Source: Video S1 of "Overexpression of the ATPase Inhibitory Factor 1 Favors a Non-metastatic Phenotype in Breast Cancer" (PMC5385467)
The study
The authors made a human triple-negative breast cancer cell line, BT549-luc, that stably overexpresses ATPase inhibitory factor 1 (IF1), a mitochondrial protein that inhibits the ATP synthase. They compare it with control cells carrying the empty vector, looking at energy metabolism, gene expression, growth, migration and invasion.

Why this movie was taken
It is a representative wound healing (scratch) assay. Confluent cell monolayers were scratched with a sterile pipette tip to make a gap, and the wells were photographed every 30 min. Two panels are shown side by side: control cells on the left, IF1-overexpressing cells on the right. Images are greyscale with no fluorescent marker shown; the vectors also carry red fluorescent protein for selection, but it is not displayed here. Each panel has a printed clock, which reads 00:00 in both the first and last usable frames, so it may not be reliable. No scale bar is visible and the total duration is not stated.

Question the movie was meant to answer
Does overexpressing IF1 affect how these cells migrate into a scratched gap, compared with control cells?

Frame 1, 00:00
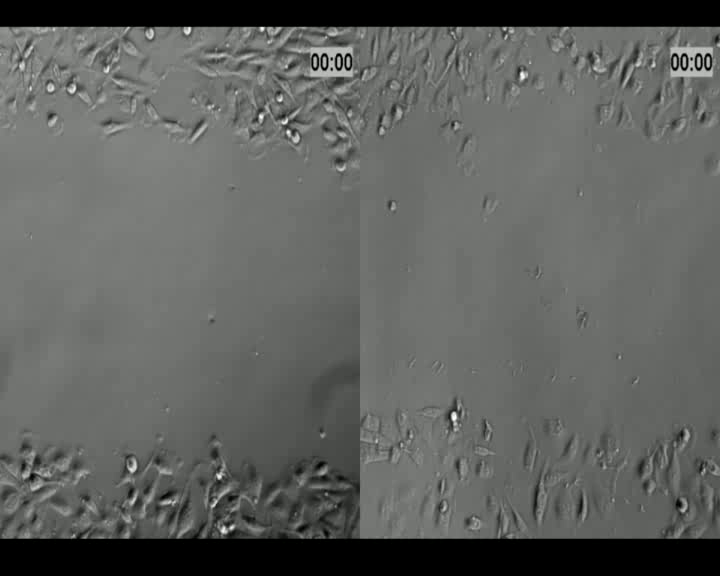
Two populations of BT549 breast cancer cells have just lost the neighbours that confined them, and each now borders a strip of bare substrate. BT549 cells are known to be mesenchymal-like with weak cell-cell adhesion, which fits the spindle-shaped, loosely packed cells along both margins. Such cells usually invade free space individually or in loose streams: actin polymerization pushes out a leading lamellipodium, integrins grip the substrate, and myosin contraction pulls the rear forward. This costs ATP, from glycolysis or from the mitochondrial ATP synthase that IF1 inhibits. IF1 could therefore alter motility through energy supply, or through mitochondrial ROS signalling and gene expression; the movie can show only the net effect on gap filling, to which division may also contribute.

At the start, both gaps are open and the cells have not yet advanced. The control gap (left) is almost cell-free, with only small specks that are probably scratch debris, and some rounded, bright cells at its margins may be damaged, loosely attached or dividing. The IF1 cells (right) form sparser margins, and a few cells or remnants already lie inside their gap, probably left by the scratch. These unequal starting points mean later comparison should follow the advance of each margin, not just the cells present in the gap.

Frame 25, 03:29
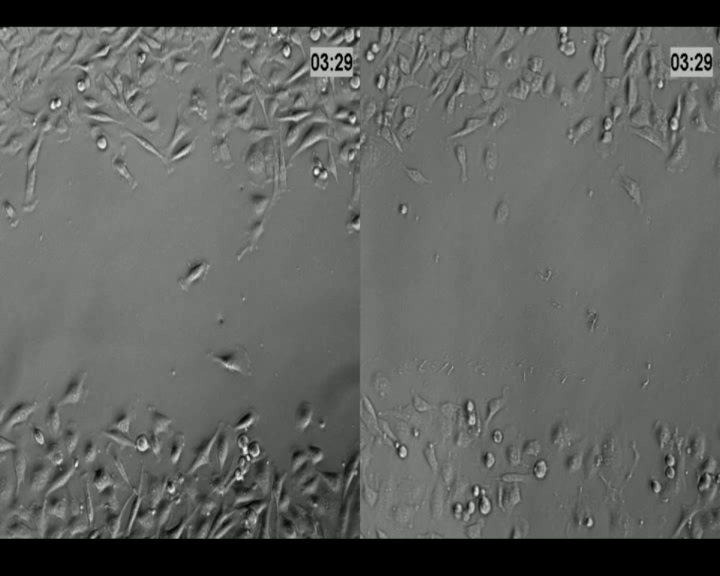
Control cells are now invading the bare strip, some of them as individuals. From the lower margin, one cell stretched out by 01:00 with a long tail still reaching back among its neighbours, was free by 01:30, and kept moving deeper with a broad, thin front. Another left the upper margin and is well inside the gap, while a separate short file of cells pushes out of that margin to one side of it. This fits actin-driven protrusion followed by myosin-powered rear release, and little cell-cell adhesion to hold leaders back. Behind these scouts, both control margins loosen and advance more modestly.

IF1 cells remain motile: a few spindle-shaped cells have left the upper margin, but less far, and the lower margin has barely advanced. More cells there are rounded, some in pairs, through division or weakened attachment. Objects isolated in their gap since the start kept their relative positions: one is a flat, attached cell that has not yet moved, and the small bright ones are probably remnants. This early lag is consistent with IF1 slowing migration, but sparser margins could also contribute.

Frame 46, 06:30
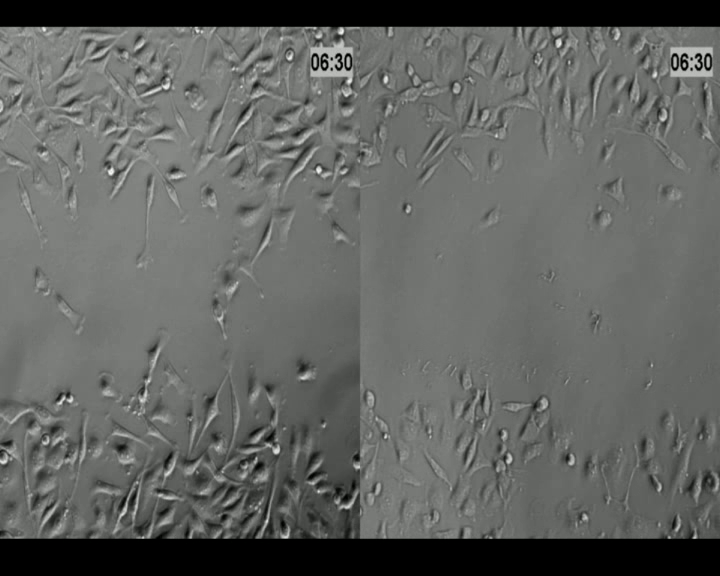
Control cells are now filling the gap from both sides, and migrating leaders are starting to link the margins. The two scouts from opposite margins converge by 04:30, touch by 05:00, then elongate and realign while staying together, so contact redirects their protrusions without sending them apart at once. A file of followers reaches them, and by 06:30 its tip almost meets a stretched cell from the lower margin. Two more upper-margin cells have pulled free and crossed about half of the gap. Division probably adds a little: one lower-margin cell rounds up by 05:30 and is replaced by a small bright pair by 06:30. Nearby, a cell that appears to have stayed round since the start bursts into blebs at 05:00 and fragments, so it is probably dying after failing to divide or re-attach.

IF1 cells form no such bridge. A few more have left the upper margin, but these scouts stay shallow; the flat cell left inside the gap by the scratch has hardly moved. Several lower-margin cells now look spread and spindle-shaped, with fewer rounded, so adhesion persists, yet net advance is small. This strengthens the case for slower migration, although sparser margins supply fewer leaders.

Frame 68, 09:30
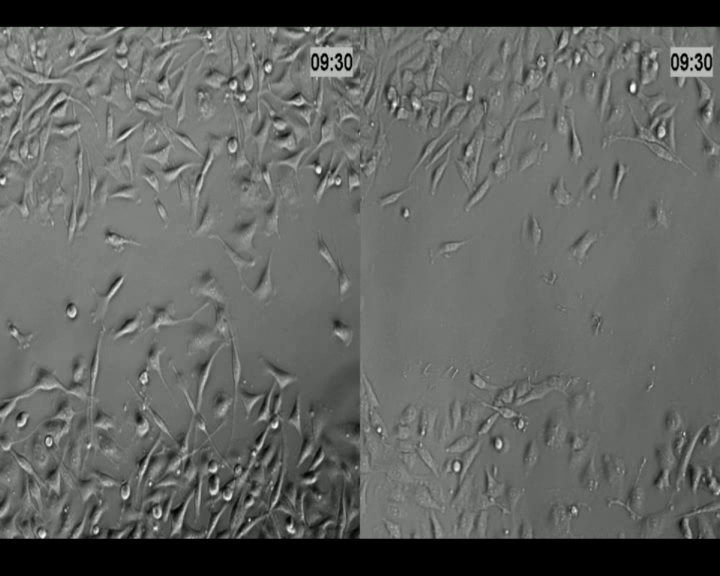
Control cells are now sending single leaders and loose chains into the middle of the gap. About half of it is covered, but an open band still lies between the two fronts and no continuous sheet has formed. Leaders from the lower margin pull free, turn and join into a loose chain close to cells descending from above, while others stretch into very long spindles, as if their fronts advance faster than myosin can release their rears. The scouts that met from opposite margins are already apart by 07:00, with a thin fibre trailing between them; each probably slid past the other and kept going. The other two upper-margin invaders touch at about 07:00 and are also drawn apart by 08:00, linked by a strand. Contacts therefore slow separation without creating stable junctions. One of this second pair rounds up by 09:00 and is still round at 09:30, probably entering mitosis, though detachment is possible. The dying cell's remnant stays put as neighbours migrate past.

IF1 cells advance too, mainly from the upper margin, where scouts are deeper and new spindle-shaped cells follow. The flat cell left inside their gap now also moves. Their lower-margin cells spread along the edge rather than into the gap, beside a fixed row of marks. Tip-damaged substrate may therefore hinder them, as well as any IF1 effect.

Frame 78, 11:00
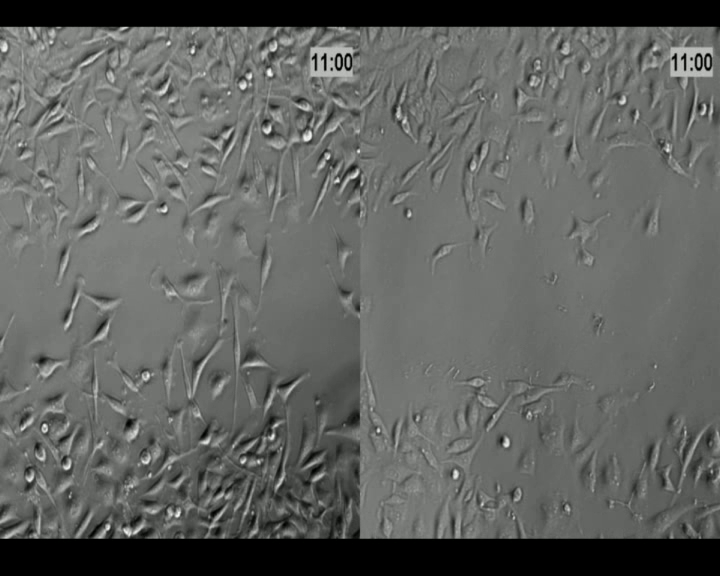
Control cells keep linking the two margins through contacts that form and break within about an hour, while division adds to the invaders. The invader that had rounded up was indeed in mitosis: by 10:00 a stacked bright pair replaces it, and by 10:30 the pair has flattened into what looks like an end-to-end spindle beside a neighbour, so adhesion was quickly rebuilt. The loose chain stretches out at 10:00, then breaks by 10:30 as its members shift apart, again arguing against stable junctions. A descending upper leader now reaches a thin process almost to lower-margin cells, but sizeable pockets remain open.

IF1 cells still advance chiefly from the upper margin. A second scout appears to descend beside an earlier one by 10:30, and the two touch by 11:00, while another barely moves despite changing shape. It therefore protrudes without net displacement. Lower-margin cells continue to elongate along the edge, so the centre stays empty, consistent with slower invasion, with sparse cells or damaged substrate still possible contributors.

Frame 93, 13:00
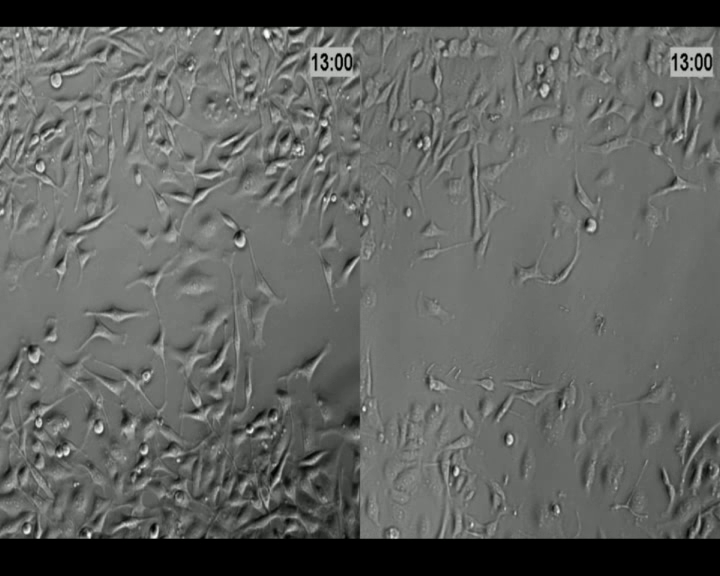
Control cells are now building longer bridges across the gap, though still without a continuous sheet. The small partner of the spread scout turns downward and by 12:30 meets a very thin spindle reaching back to the lower margin; this chain persists at 13:00, although neighbours keep rearranging. More lower-margin cells crowd in behind, leaving open pockets at both sides. A leader near the lower margin withdraws its tail and rounds by 13:00, and another rounds in mid-gap; both are probably entering mitosis, but no daughters are visible yet.

IF1 cells extend their upper advance. One scout descends steadily as a flat cell. The central pair is drawn apart until only a thin link joins them at 12:00; the upper member then rounds by 12:30 and stays round at 13:00, probably entering mitosis, while the lower one keeps its tail to it and meets another scout, making a curved file. Motility and long-range protrusion are thus retained, but lower-margin cells still align along the scratch edge. The broad cell-free centre supports slower closure, with edge damage and sparse cells still confounding it.

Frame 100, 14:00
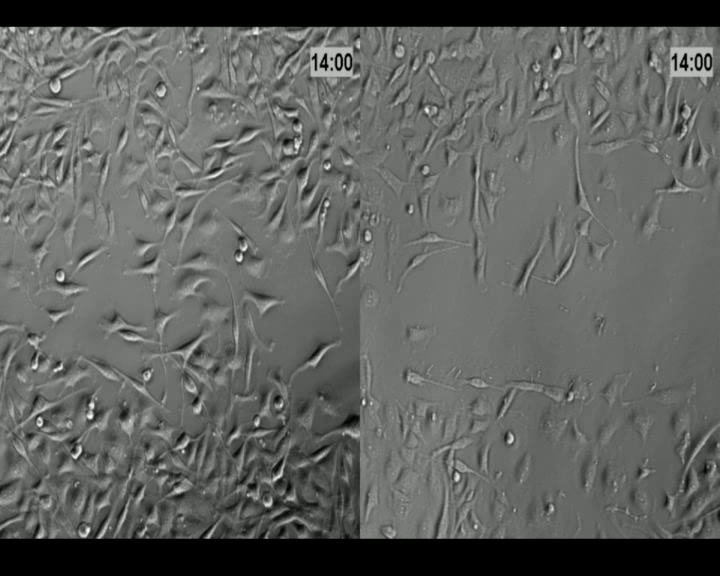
Control cells now add invaders by division as well as migration. The cell that rounded in mid-gap stays round at 13:30 and becomes a bright pair by 14:00, confirming mitosis, and a round lower-margin cell has also split. I am less sure that the leader that withdrew its tail was dividing: it ends as irregular bright fragments, so blebbing or death is possible. The chain joining the margins persists, while two spindle-shaped cells beside it move sideways until one appears to touch it. Invaders are therefore filling in around existing contacts, though pockets remain open at both sides.

IF1 cells also appear to proliferate: the rounded member of their former central pair has flattened, apparently into two small cells. The curved file beside it opens into a V with a thin link but gains little depth. One flat scout continues deeper and approaches the lower margin, whose own cells stretch end to end along the scratch edge. That alignment suggests guidance by the damaged edge, so slow closure cannot be attributed to IF1 alone.

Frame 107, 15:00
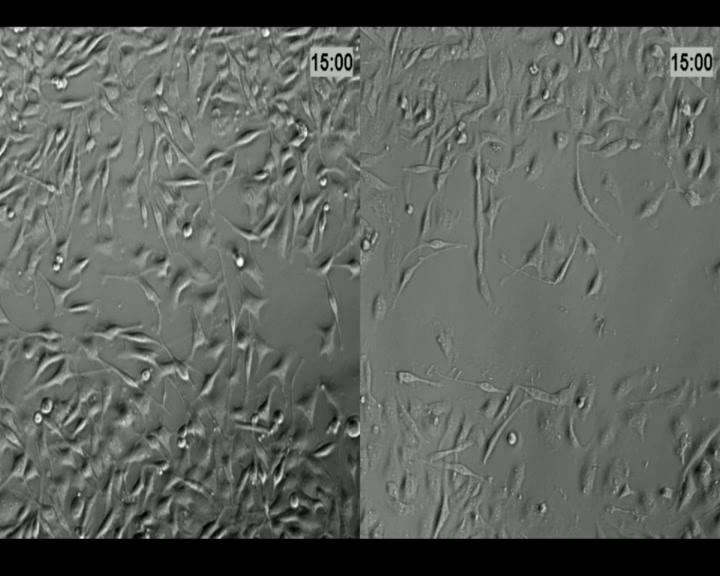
Control cells are consolidating bridges across the gap while adding cells within it. At one side pocket, a lower-margin leader reaches up to the tip of a long descending spindle by 14:30, then draws close beneath it by 15:00, making a second link between margins. Near the earlier chain, elongated cells align into a band along the lower front, but contacts rearrange and pockets remain. A round cell inside the gap becomes a bright pair by 15:00, consistent with completed mitosis. Where I suspected a leader was dying, flat, spread cells now occupy the site, so blebbing during division may be the better reading, although neighbours could have moved in.

IF1 cells protrude without matching gains. One long scout extends its tip deeper, and a short spindle appears ahead of the central pair, but one pair member pulls back. The flat scout nears the lower margin at 14:30, then turns aside and slightly back, so weak directional persistence may add to slow closure. Lower-margin cells still stretch along the edge.

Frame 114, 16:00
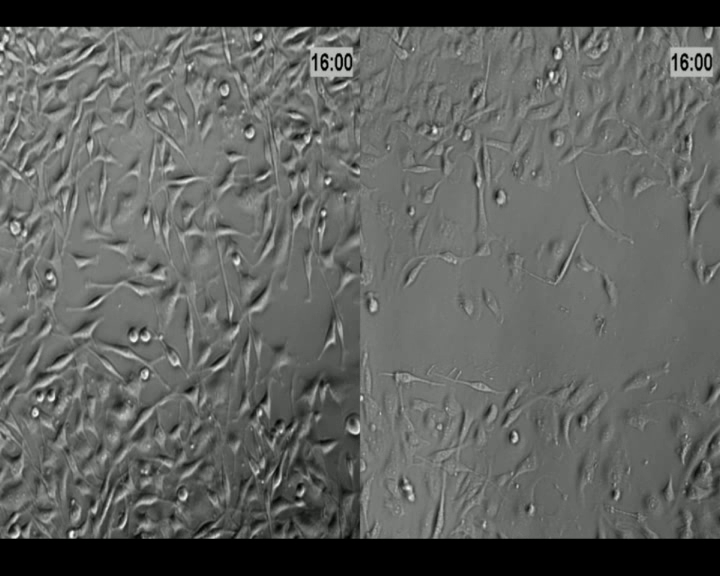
Control cells are closing the remaining pockets by rearranging and dividing at the front. One rounded invader forms a lobed cluster by 15:30 and has flattened away by 16:00, consistent with division and quick re-spreading. A large round lower-margin cell becomes two daughters. More strikingly, two round cells replace part of the stretched chain within 30 minutes, probably because a member rounded and cleaved, although two neighbours could have rounded together. Mitotic rounding therefore interrupts bridges only briefly while other contacts hold, and the largest side pocket narrows.

IF1 cells lose some reach. The long scout shortens by 15:30, and a flat cell now lies where its tip had been, so it may have been two cells in tandem that separated. The earlier flat scout retreats further toward the upper margin, strengthening the case for weak persistence. One upper scout rounds up and a lower-margin cell apparently divides, so proliferation continues while lower-margin cells still hug the scratch edge.

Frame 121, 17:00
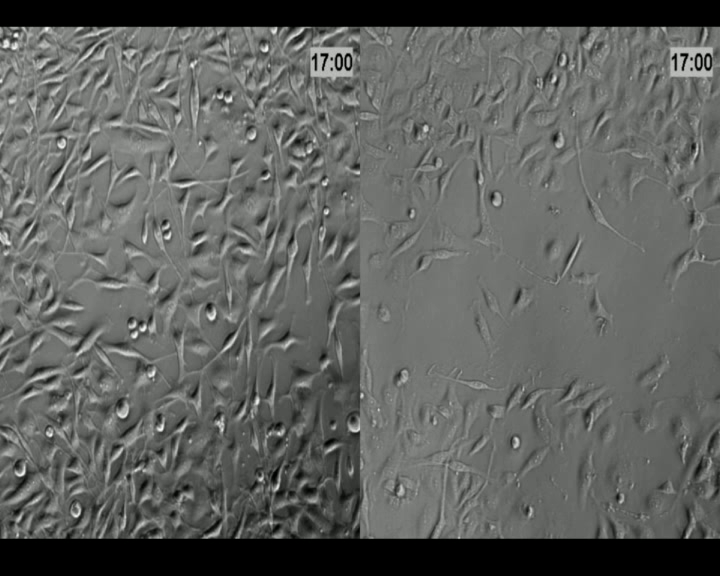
Control cells keep dividing inside the nearly filled gap, so cell number as well as movement is closing the last pockets. The two round cells in the broken chain become three by 16:30 and a cluster of about four by 17:00. This favours two neighbours having rounded together and divided in turn, correcting my preferred reading of one cleaved cell, although a retracting neighbour could have joined. The two earlier lower-margin daughters have flattened, while new large round cells appear in the gap and behind its edge, probably entering mitosis. One rounded lower-margin cell becomes irregular and fragmented, so blebbing or death is possible. Other invaders enter the side pocket.

IF1 cells now make one of their clearest advances. Two small flat cells, one of them probably the scout that had been retreating, lengthen into spindles directed toward the lower margin; another cell appears beside them, and a scout reaches a fixed remnant. Productive polarity is therefore not abolished, and a retreat can be reversed within an hour. A spindle lying along the lower edge rounds up, probably for mitosis, but that margin barely moves and the centre remains largely open.

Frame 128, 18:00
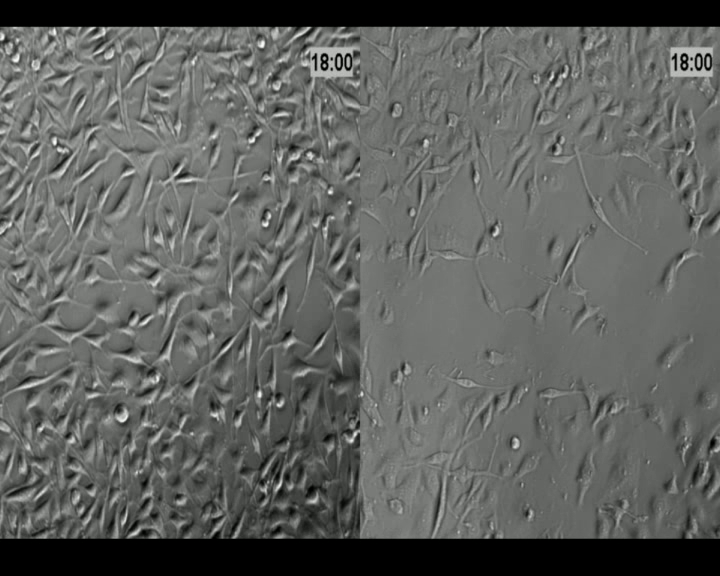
Control cells are turning recent divisions back into gap coverage. The four-cell cluster loses its round shapes in stages: two remain round at 17:30, and these flatten by 18:00, as expected when daughters rebuild substrate adhesions. This supports successive mitoses there. A large round invader also gives way to broad, flat cells, probably after division, and elsewhere a round cell becomes a pair by 18:00. One large lower-margin cell stays round for the whole hour, so prolonged mitosis or poor attachment is possible. The remaining pockets are crossed by more connected processes.

IF1 cells divide too: a rounded upper-margin cell is a pair by 17:30, and the one along the lower edge also becomes a pair. One of the two invading spindles shortens into a flat cell close to the lower margin, while the other links to a neighbour through a thin arc. A cell near the lower margin moves modestly inward, so that side is not wholly immobile. But the long scout barely advances and a broad central gap persists: proliferation and motility continue, with slower net filling.

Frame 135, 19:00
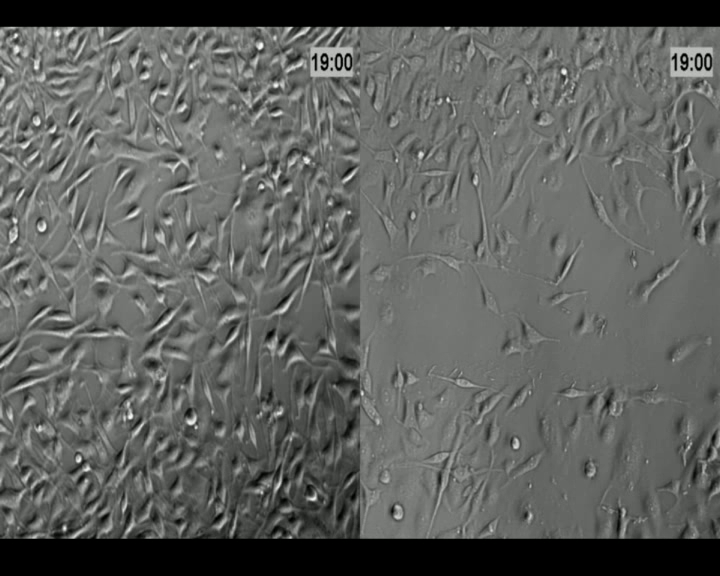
Control cells are now mostly rearranging within a nearly filled gap. Daughters of recent divisions flatten and merge into the population within half an hour, while spindle-shaped neighbours align along one another, as crowded elongated cells often do. The largest side pocket remains open, so closure there is slow. The large round lower-margin cell does not give a clean pair: it breaks into irregular blebs by 18:30 and leaves small bright fragments by 19:00, so failed mitosis or apoptosis is more likely than completed division. Another cell rounds nearby, probably for mitosis.

IF1 invaders gather in the centre without bridging the gap. The thin arc still joins two of them at 18:30 and is reduced to a faint strand by 19:00, while the cell at its deeper end moves on and meets the flat invader that had already come down close to the lower margin and now shifts slightly back. Both probably came from the upper margin, so this contact does not join the two edges. On the far side, a spindle also migrates inward. The lower-edge daughters re-spread, but most cells there still stretch along the scratch. Locomotion persists, yet the long scout stalls and the gap remains broad.

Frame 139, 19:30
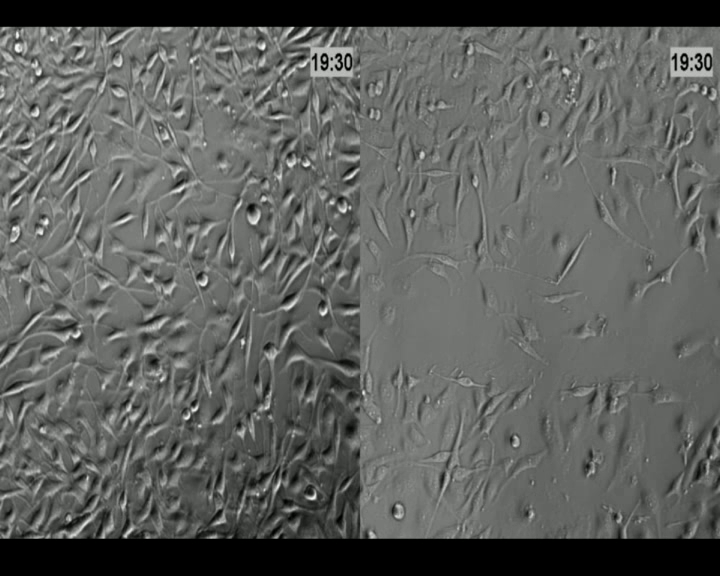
Control cells are entering another wave of mitotic rounding inside the nearly filled gap. The lower-margin cell that had rounded near the dying one is now a bright pair, confirming mitosis, and another round cell nearer the upper margin has become a small cluster, probably also daughters. Several new round cells appear among the invaders, one beside the largest side pocket, which neighbouring cells are narrowing. These divisions so deep in the gap suggest that crowding has not yet stopped proliferation. A blebbed, vacuole-like body lies in the lower front where the round remnant of the first dying cell had sat for hours among its neighbours; the remnant may be breaking down or being engulfed, or a cell there may be newly damaged. Spindles rearrange around it.

IF1 cells change shape more than they advance. The flat invader and the cell it met stay close together and extend a process toward the lower margin without reaching it. The far-side spindle reaches back toward upper neighbours, while the long scout's tip remains stalled. Rounded cells appear behind the upper margin, probably dividing, but a lower-margin cell turns ragged and may be dying. The broad gap persists, so division and protrusion are not translating into closure.

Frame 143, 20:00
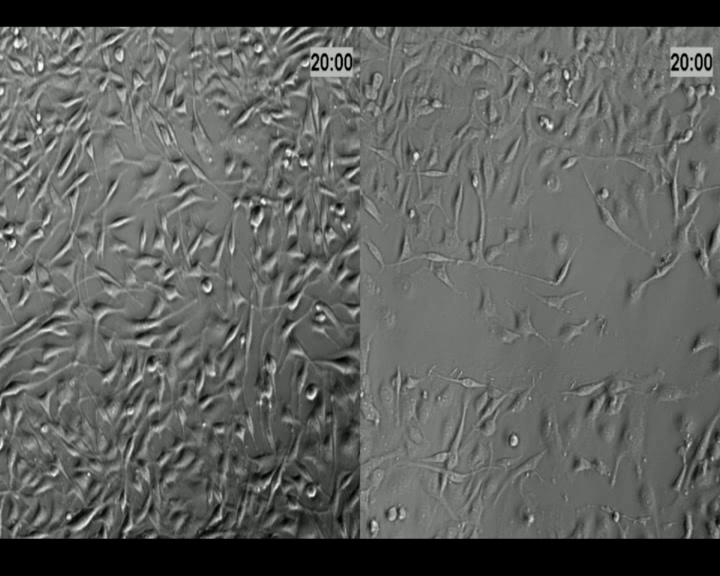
Control cells complete some of the divisions just begun and re-spread quickly. The bright daughter pair behind the lower margin is no longer distinguishable among its flattened neighbours, and the round cell beside the largest side pocket has become a small cluster, probably daughters, with spindles reaching along the pocket's edge. Another round invader in mid-gap has not cleaved, while a new round cell appears near the lower front. The vacuole-like body shrinks into a compact rounded form with small fragments, consistent with damage but not proof of death.

IF1 cells divide yet lose reach. One round cell behind the upper margin and another deep behind the lower one become pairs. The central cells pull into a taut, end-to-end chain running along the gap rather than across it. The flat invader and its neighbour separate, and the process aimed at the lower margin retracts. Protrusions are thus made but not always converted into advance. The ragged lower-margin cell's site now holds spread cells, weakening my suggestion that it was dying.

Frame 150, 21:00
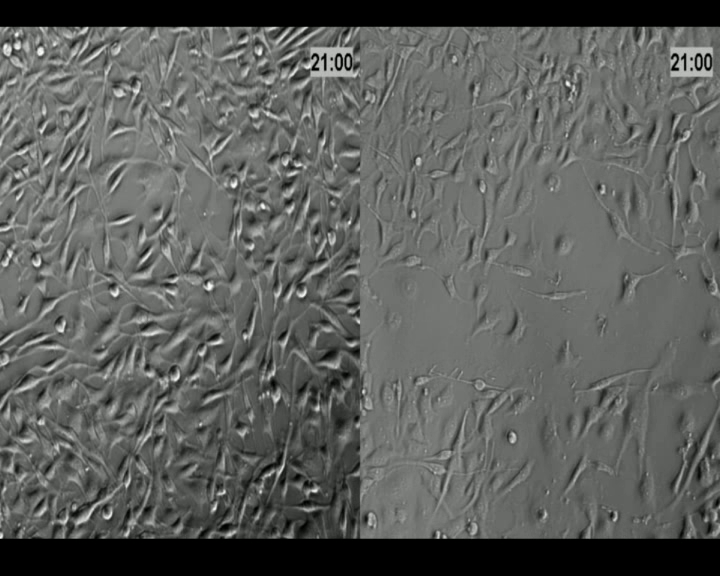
Control cells are still rearranging and dividing, so coverage is patchy rather than steadily increasing. Spindles extend across the largest side pocket and narrow it, while neighbours near the upper margin draw apart around a rounder clearing. This fits weakly adherent cells that exchange positions without sealing into a stable sheet. The round cell near the lower front is no longer distinguishable by 21:00, probably because it has divided or re-spread. The mid-gap cell ends smaller beside an oval neighbour, so division is possible but unproven. A very large cell that had rounded toward the upper margin does not make a simple pair: by 20:30 it is replaced by a cluster of several small bodies, and by 21:00 flat cells surround a single bright one. A multipolar division or fragmentation would explain this. Several other cells round up, probably for mitosis.

IF1 cells lose their chain along the gap: by 20:30 it has broken into shorter, separate spindles, as if contraction overcame their contacts. The long scout also shortens. Yet one small cell steadily nears the lower margin, and a lower-margin spindle now reaches obliquely inward. The upper daughter pair merges into its neighbours, consistent with re-spreading. The cells thus remain motile and proliferative, but uncoordinated advances and retractions leave the gap broadly open.

